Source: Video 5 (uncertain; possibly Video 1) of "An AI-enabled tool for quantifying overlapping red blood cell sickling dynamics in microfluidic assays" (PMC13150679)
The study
The authors build an automated image-analysis pipeline that segments, separates and counts healthy and sickled red blood cells in time-lapse movies, and compare it with manual counting across cell densities and drug conditions.

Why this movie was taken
It is a test recording for the pipeline. Washed red cells from a homozygous sickle cell disease patient lie in a two-layer PDMS device; gas with 2% O2 and 5% CO2, balanced with N2, in the upper channel induces hypoxia. Video 5 has 100% haemoglobin modification by the drug osivelotor; Video 1 belongs to a cell-density series, for which no drug is mentioned. Single brightfield panel, 60× oil objective, no fluorescent marker or overlay. Recorded at 4 frames per s; the analysis covers 0–120 s. No clock or scale bar; the file's playback timing is not stated.

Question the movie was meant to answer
Do the cells change shape during hypoxia, and if so which ones, when, and how many?

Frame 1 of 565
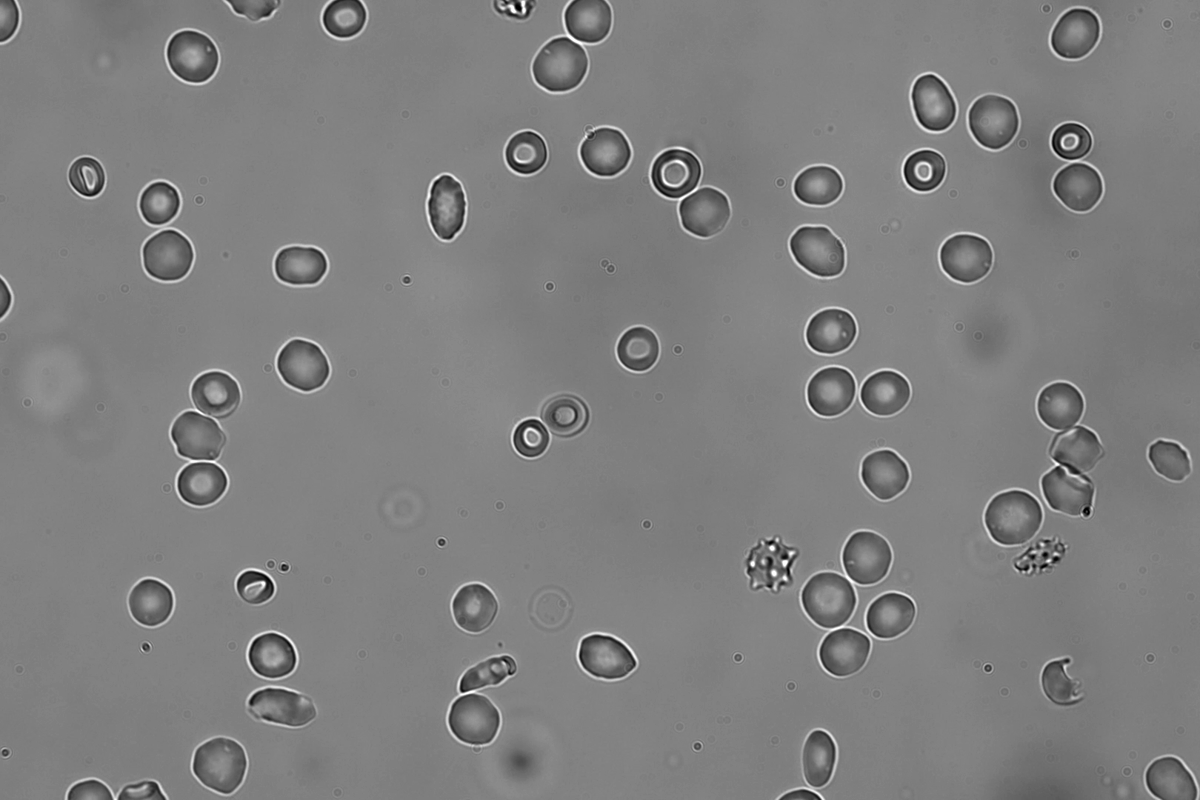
These are red cells from a person with homozygous sickle cell disease: membrane sacs over a flexible spectrin skeleton, packed with haemoglobin S. With oxygen bound, haemoglobin S stays dissolved and the cell can deform. When oxygen leaves, the tetramers switch to the T state, the mutant β6 valine docks into a neighbouring molecule, and stiff fibres nucleate and grow after a delay that depends steeply on haemoglobin concentration. The 2% O2 gas drives that step, so each cell's outline tests whether its fibres push out the membrane. If this is the osivelotor recording, the drug would hold haemoglobin in its oxygen-binding form and should oppose this.

At this moment most cells look unsickled: smooth, round to slightly oval, many with the paler centre or ring of a biconcave disc, and an even interior that suggests no large fibre bundles, though brightfield cannot exclude short polymers. The population is already mixed. Two cells are studded with spicules, a few are elongated or angular, including two touching neighbours with creased surfaces, and one is deeply notched. Some are probably irreversibly sickled, dehydrated or damaged cells, since repeated sickling is known to leave such shapes. Because hypoxia's start is not marked, one frame cannot separate these from early sickling; only later change can.

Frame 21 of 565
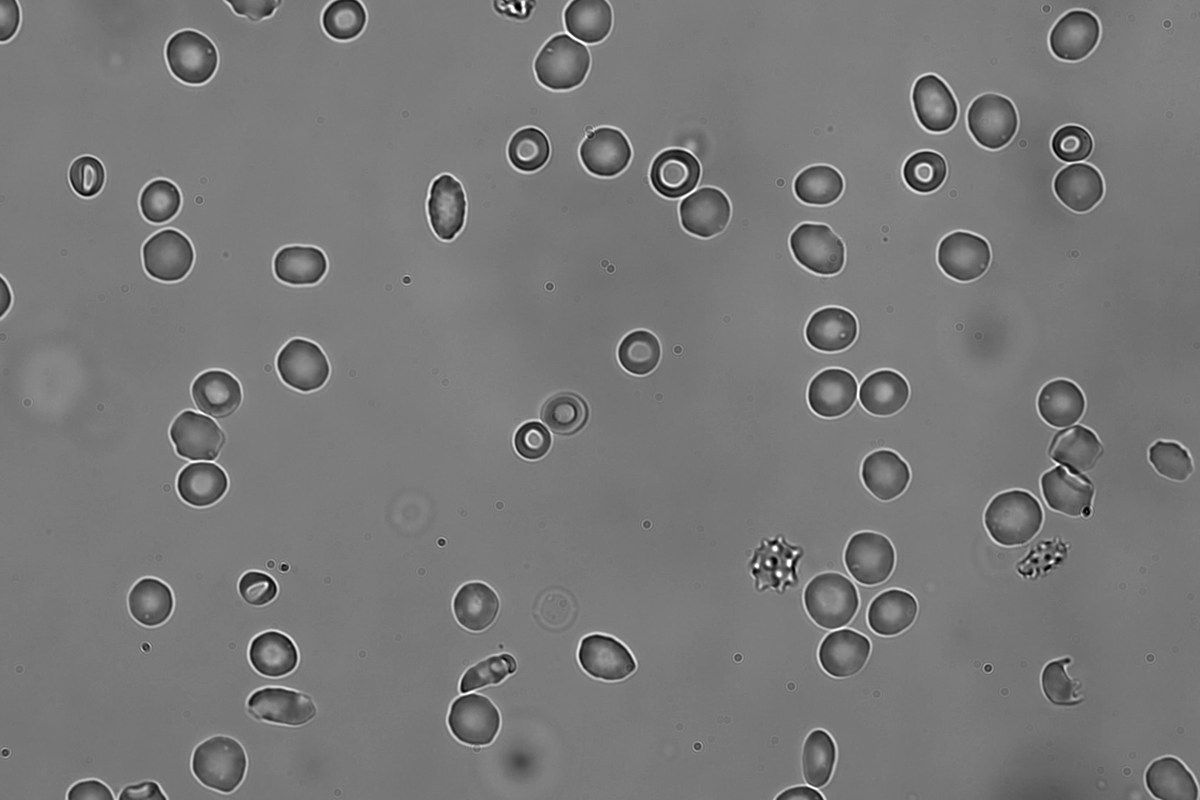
No cell has visibly begun to sickle. The discs keep their smooth outlines, pale centres and even interiors, and the small shifts of loosely settled cells do not alter their shape. If each frame is one recorded frame, only about 5 s have passed. That is too short to show protection by a drug: oxygen must first leave through the PDMS and unload from haemoglobin, and then haemoglobin S must still nucleate its fibres. Cells with dilute haemoglobin or much fetal haemoglobin are known to wait longest.

The spiculated, creased, elongated and notched cells also hold their forms, neither worsening nor relaxing. This modestly favours the earlier reading that they were misshapen beforehand, by a remodelled membrane skeleton or dehydration, rather than caught in rapid sickling. Fibres that had already stopped growing would look equally static, so the interval gives a baseline: misshapen cells here should not be counted as new sickling events.

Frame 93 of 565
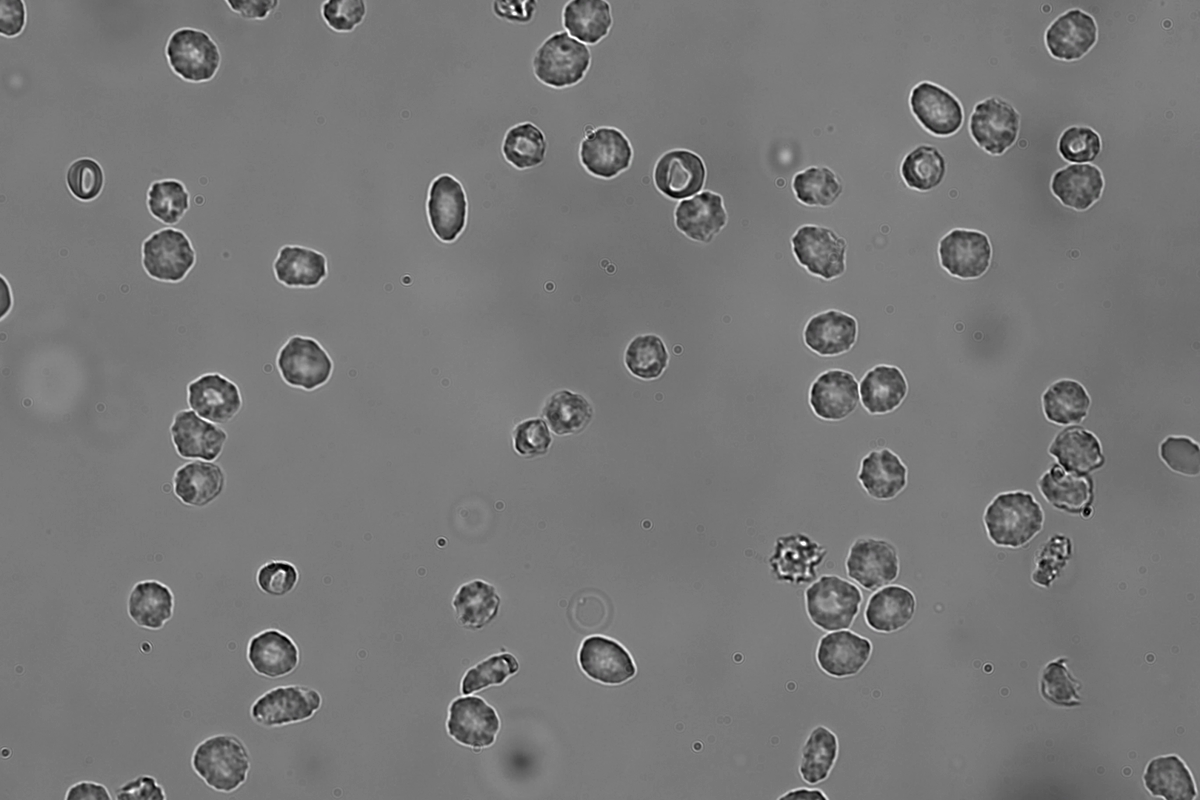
Sickling has swept through the population: haemoglobin S is now polymerising in most cells. Discs become mottled with scalloped or angular edges and pale centres break up, as expected if fibres fill the cytoplasm and push on the membrane. An isolated disc between a small cupped cell and an elongated cell turns first, over frames 31–38, and the elongated cell follows. Half of the cells that could be timed have turned by about frame 59 (15 s if none were dropped), yet the large disc in the cluster of four turns only at frame 90, about 9 s after the last of its partners. The visible switch usually takes only about half a second, so cells differ mainly in waiting time. That fits nucleation delays, which are known to be extremely sensitive to haemoglobin S concentration (PMC7334536).

Many small domains rather than crescents suggest multiple nucleation sites, known to follow rapid deoxygenation. Misshapen cells also respond: the creased pair and notched cell mottle, both spiculated cells lose their regular knobs, and two ovals turn finely granular behind nearly smooth outlines. Being misshapen beforehand therefore does not exclude new sickling. A tall, already rough oval and a folded cup barely change. Such widespread sickling argues against full osivelotor modification.

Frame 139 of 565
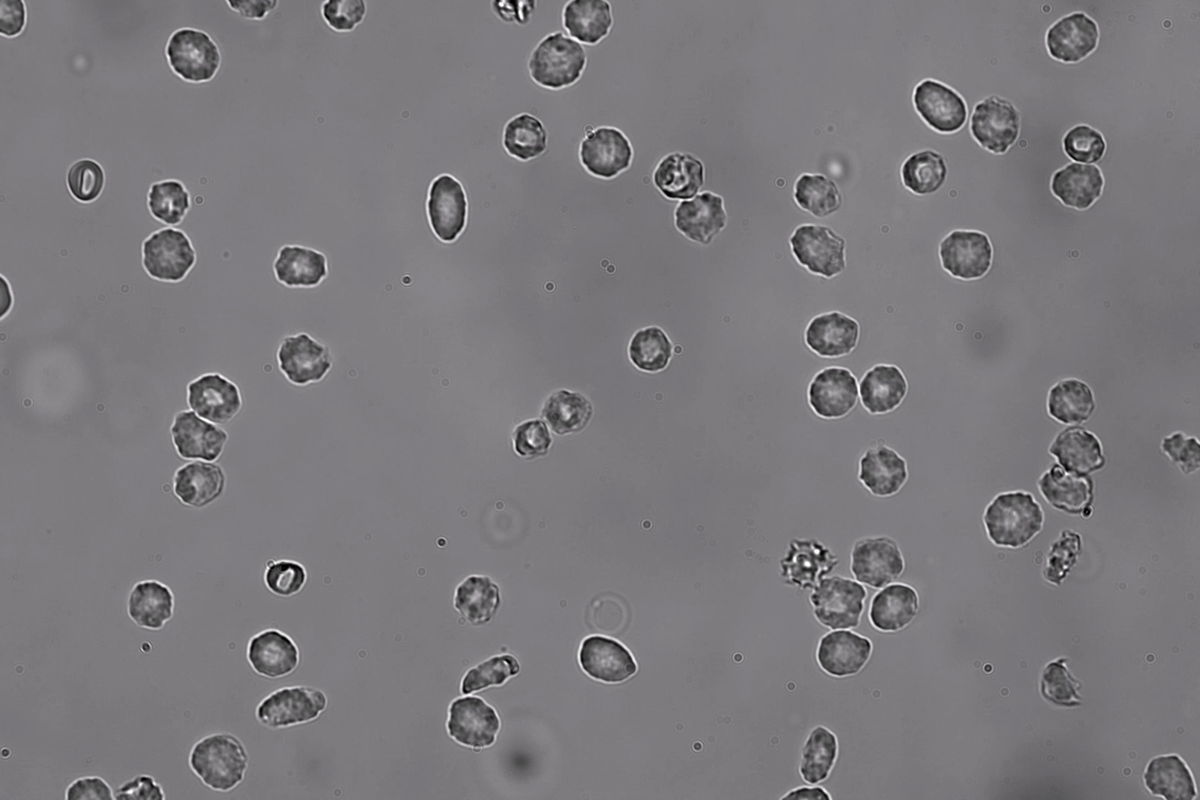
Sickling has passed from a wave into a slow tail: nearly every cell has turned, and only the last nucleators are still converting. The large ringed disc touching an already mottled neighbour buckles its ring and becomes coarsely patchy over about frames 91–102. A smooth oval at the field's edge turns patchy at about frame 99 and is deeply lobed by frame 111, so at least one holdout was delayed rather than unable to sickle. Both change more slowly than most earlier cells, perhaps because fewer nuclei form when the delay is long.

Cells that had already turned mostly keep their scalloped forms. This fits fibres meshing into a stiff gel that holds the membrane. The large late-turning disc in the cluster still roughens, probably as its fibres lengthen or bundle. None visibly returns to a smooth disc.

Two ovals keep nearly smooth outlines but granular interiors, so outline alone would miss them. Dense, dehydrated cells are known to polymerise readily (PMC3033152), and a stiff membrane could hide that at the edge; this is probable, not shown. Only the tall oval and a small folded cup show almost no response, and brightfield cannot say whether they hold polymer.

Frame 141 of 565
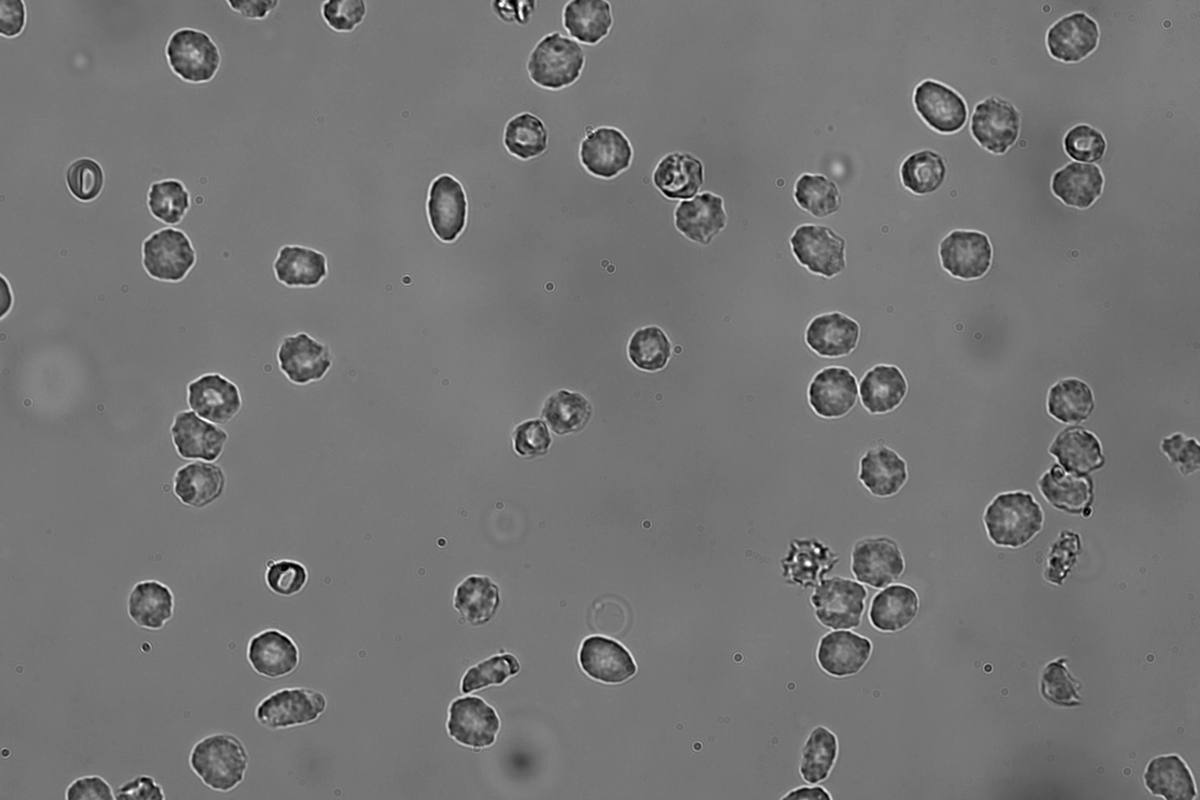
No cell visibly changed state over these two frames, about half a second if none were dropped. The sickled cells keep the same scalloped or angular edges and mottled interiors, and the two granular ovals keep their fine texture behind nearly smooth outlines. The slight overall shift in image tone affects the empty background as much as the cells, so it is not a sign of haemoglobin changing its oxygen state.

This stillness fits the end of the slow tail already described. Most cells took only about half a second to convert, so a cell caught mid-transition should have changed at least slightly here, and none does. The gelled cells are probably held by their fibre networks. The tall oval and the folded cup, the only whole cells with almost no response, are either still waiting for nucleation or contain polymer that does not alter them. The interval is too short to tell these apart.

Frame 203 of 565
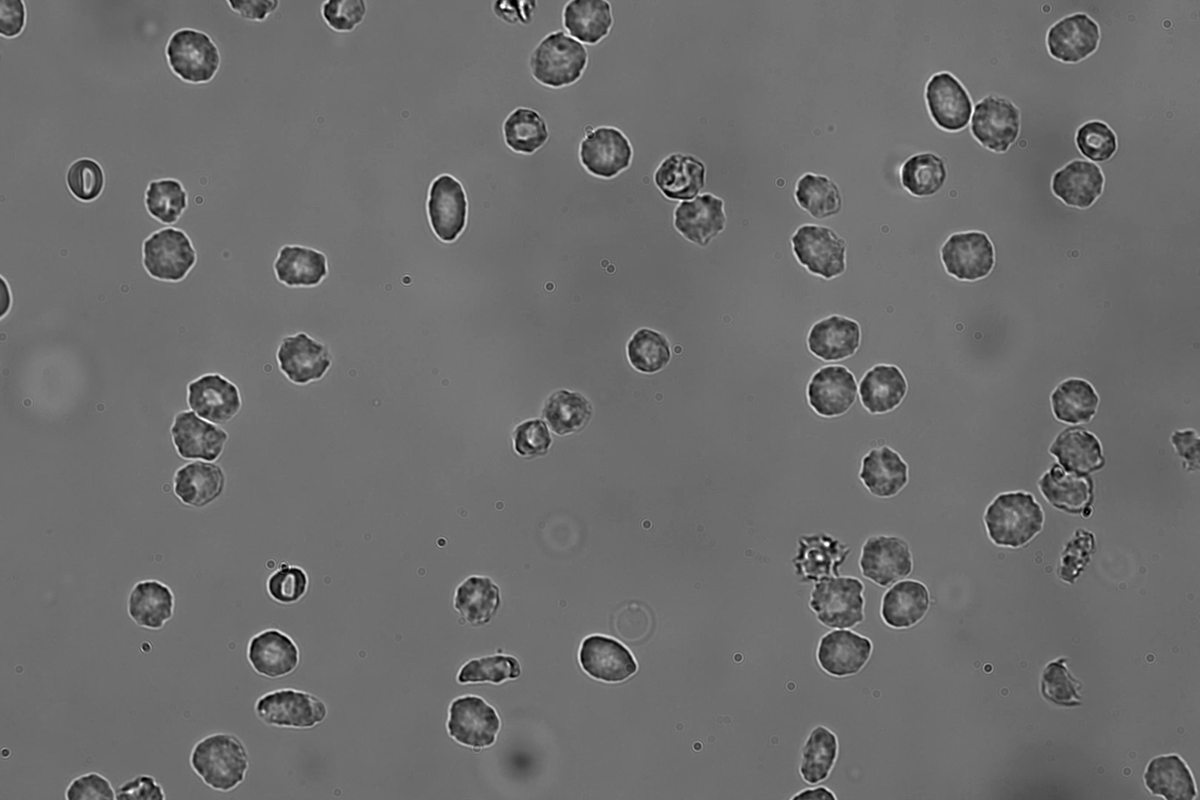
The sickling response has reached a plateau: no cell visibly converts over these 62 frames, about 15 s if none were dropped and many times longer than one conversion takes. The wave seems to have stopped because almost every cell has already turned, not because a large resistant group remains. The tilted and tapered ovals stay granular inside nearly smooth outlines, and most small cupped or ringed cells are angular and mottled. Only the tall oval and one folded cup remain essentially as they were; they may be rich in fetal haemoglobin, or so dense that polymer changes little that brightfield can show.

The sickled cells keep their scalloped edges and mottled interiors, with no clear further growth and no recovery, as expected of gels held by continuing hypoxia.

What changes is mostly position. The tilted oval turns more upright and meets its mottled neighbour, a small cupped cell changes its apparent ring, probably by tilting, and the bent, elongated cell swings away from the disc beside it, most clearly around frames 182–193. A clustered cell also separates from its patchy partner. These look like passive movements of loosely attached cells, not sickling events, and suggest those contacts were weak.

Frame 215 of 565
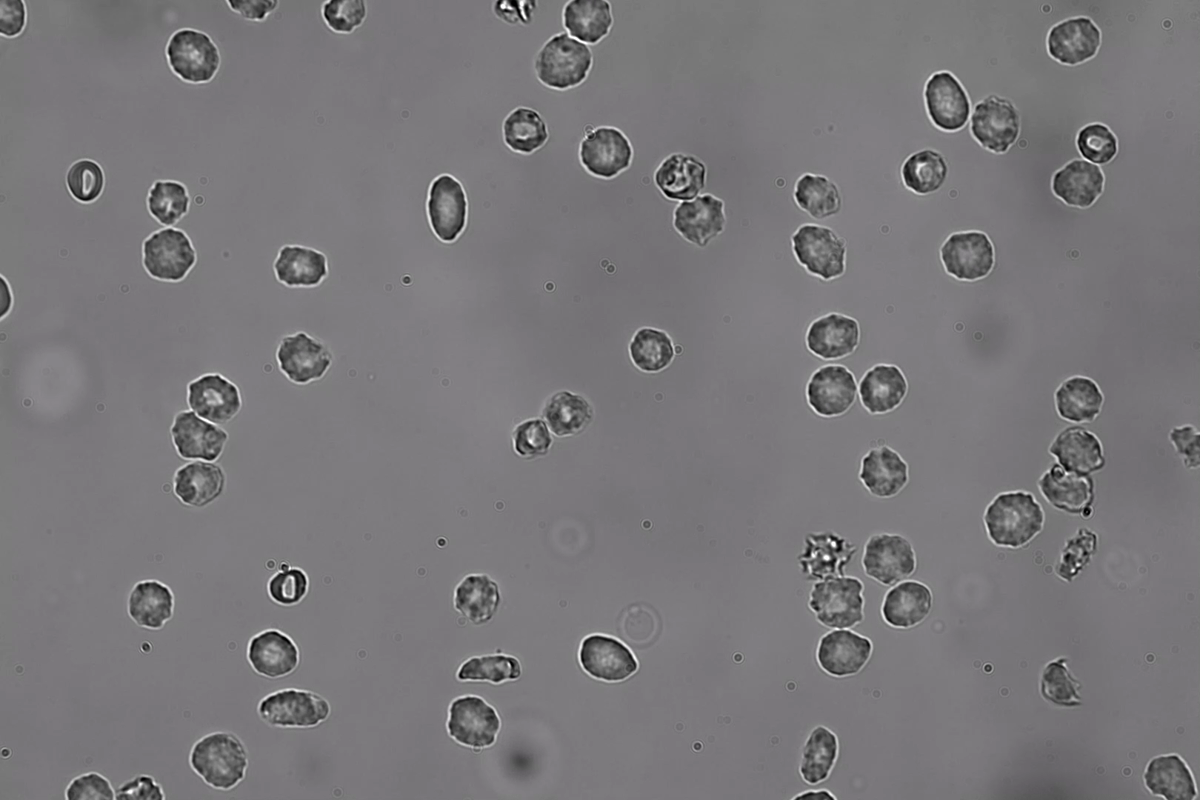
The plateau holds: no cell visibly sickles or relaxes over these 12 frames, about 3 s if none were dropped. Because nearly all cells have already turned, this mainly shows that the gelled state is stable rather than that some cells resist. The tilted and tapered ovals keep nearly smooth outlines over granular interiors.

The small ringed cell below the tilted oval stays angular and mottled. The bright flare at its edge is an out-of-focus particle drifting past, so its fading reports nothing about polymer. The cell's pale centre brightens slightly while its corners stay put, which suggests a little rocking on the surface that alters how its concavity refracts light.

The larger spiculated cell and a few sickled cells drift slightly yet carry their spikes or scallops with them. Keeping shape while moving fits stiff cell bodies, probably fibre gels, that are only loosely attached. Brightfield alone does not measure that stiffness.

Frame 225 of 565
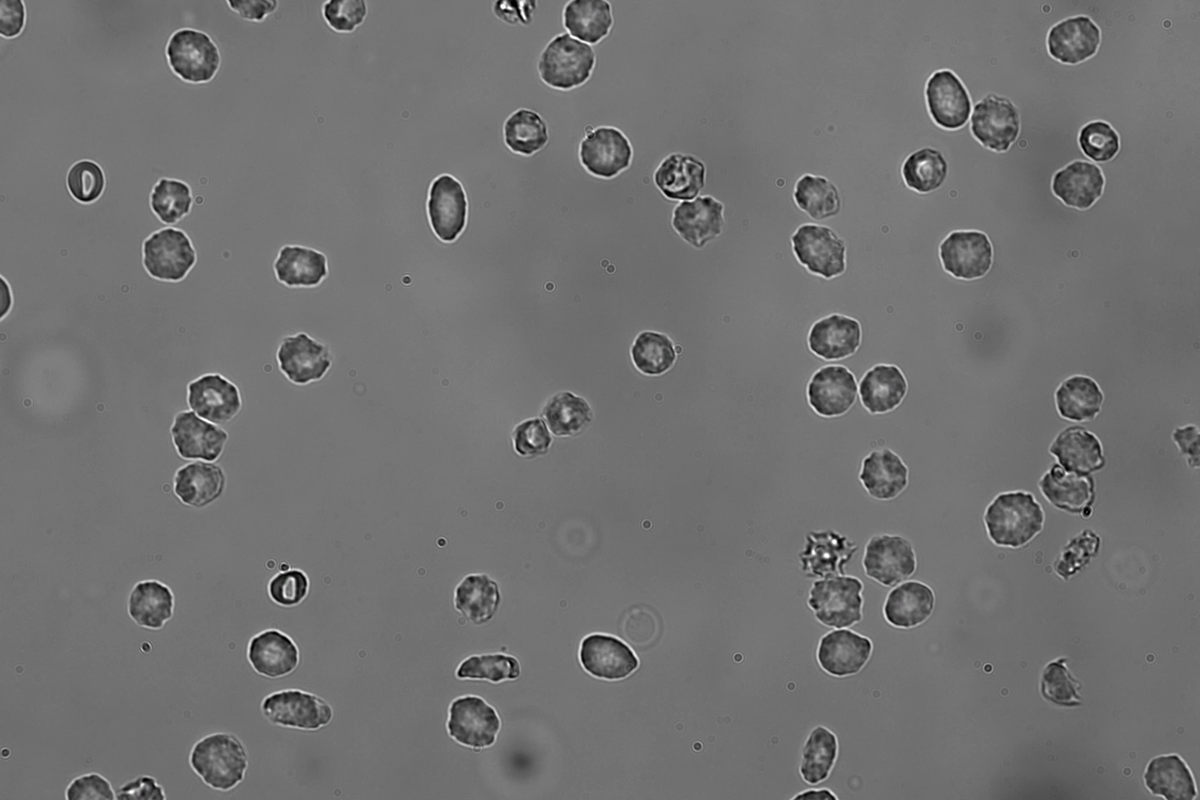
The population stays on its plateau: over these 10 frames, about 2.5 s if none were dropped, no cell sickles or relaxes. The mottled cells keep the same corners and scallops, including those in the touching trio and the polygonal cell near it, and two ovals stay granular behind even outlines. Since frame 141 this makes about 21 s without a visible conversion. Few unconverted cells remain, so the quiet reflects a population that has already sickled more than slow nucleation in many cells.

The lack of recovery also says something about oxygen. Haemoglobin S fibres are known to melt quickly on reoxygenation, so the persistent shapes suggest the cells are still deoxygenated, although a remodelled membrane could hold some distortion by itself.

The small mottled, cupped cell touching a sickled neighbour near the tilted oval shows a slightly rounder pale centre, and a few cells drift slightly. These probably reflect tilting and loose attachment, not new polymer.

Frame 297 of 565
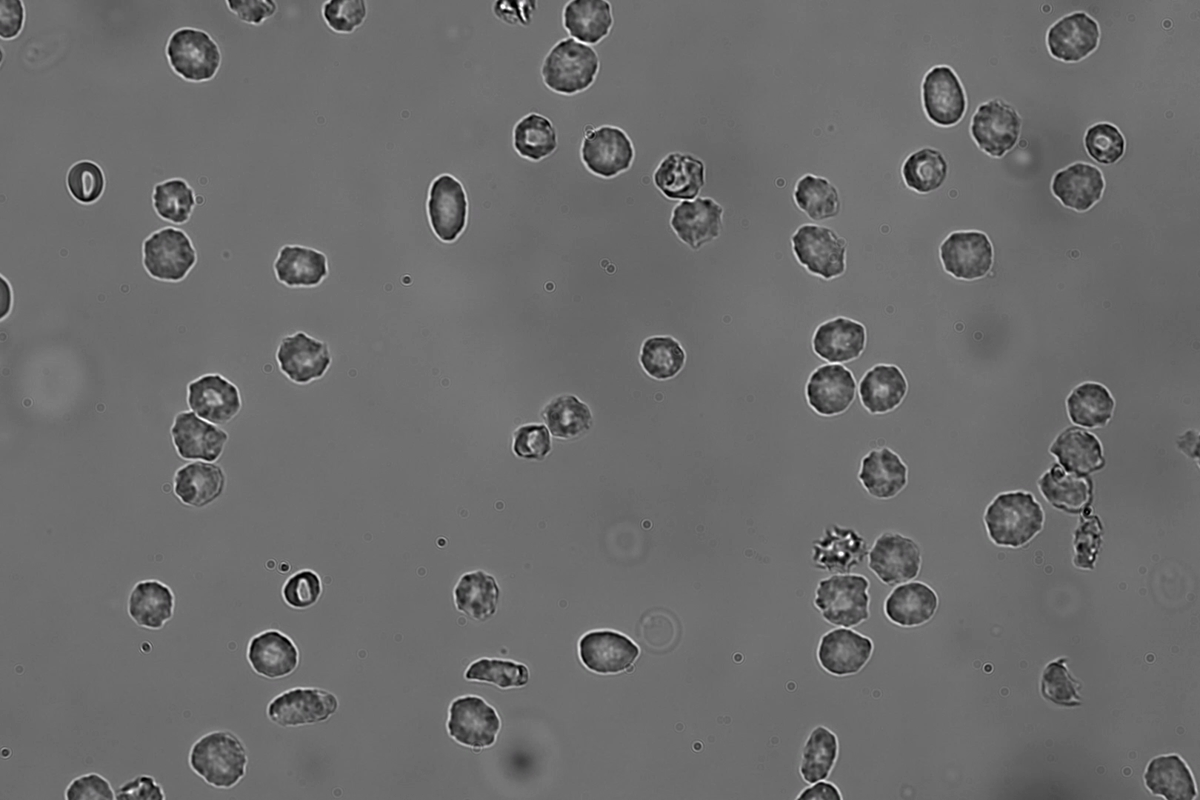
The population stays on its plateau: over 72 frames, about 18 s if none were dropped, no cell clearly sickles or relaxes. That makes about 39 s since frame 141, many times longer than a single conversion, so the fibre gels are stable under this hypoxia. The tapered and tilted ovals keep nearly smooth outlines and granular interiors, although the first rotates to lie flatter and the second pulls away from its mottled neighbour. Changes in the pale centres of the small cupped cells are more likely tilting than late sickling.

Cells mainly rearrange. The smaller, elongated spiculated cell swings upright and, from about frame 261, meets the small dark body on the creased pair; a scalloped disc also drifts past that pair. The larger spiculated cell shifts while keeping its spikes. Many other cells barely move, so a weak flow is probably displacing only the least firmly attached. These contacts do not demonstrate specific adhesion: passive collision suffices, and no change of state follows them.

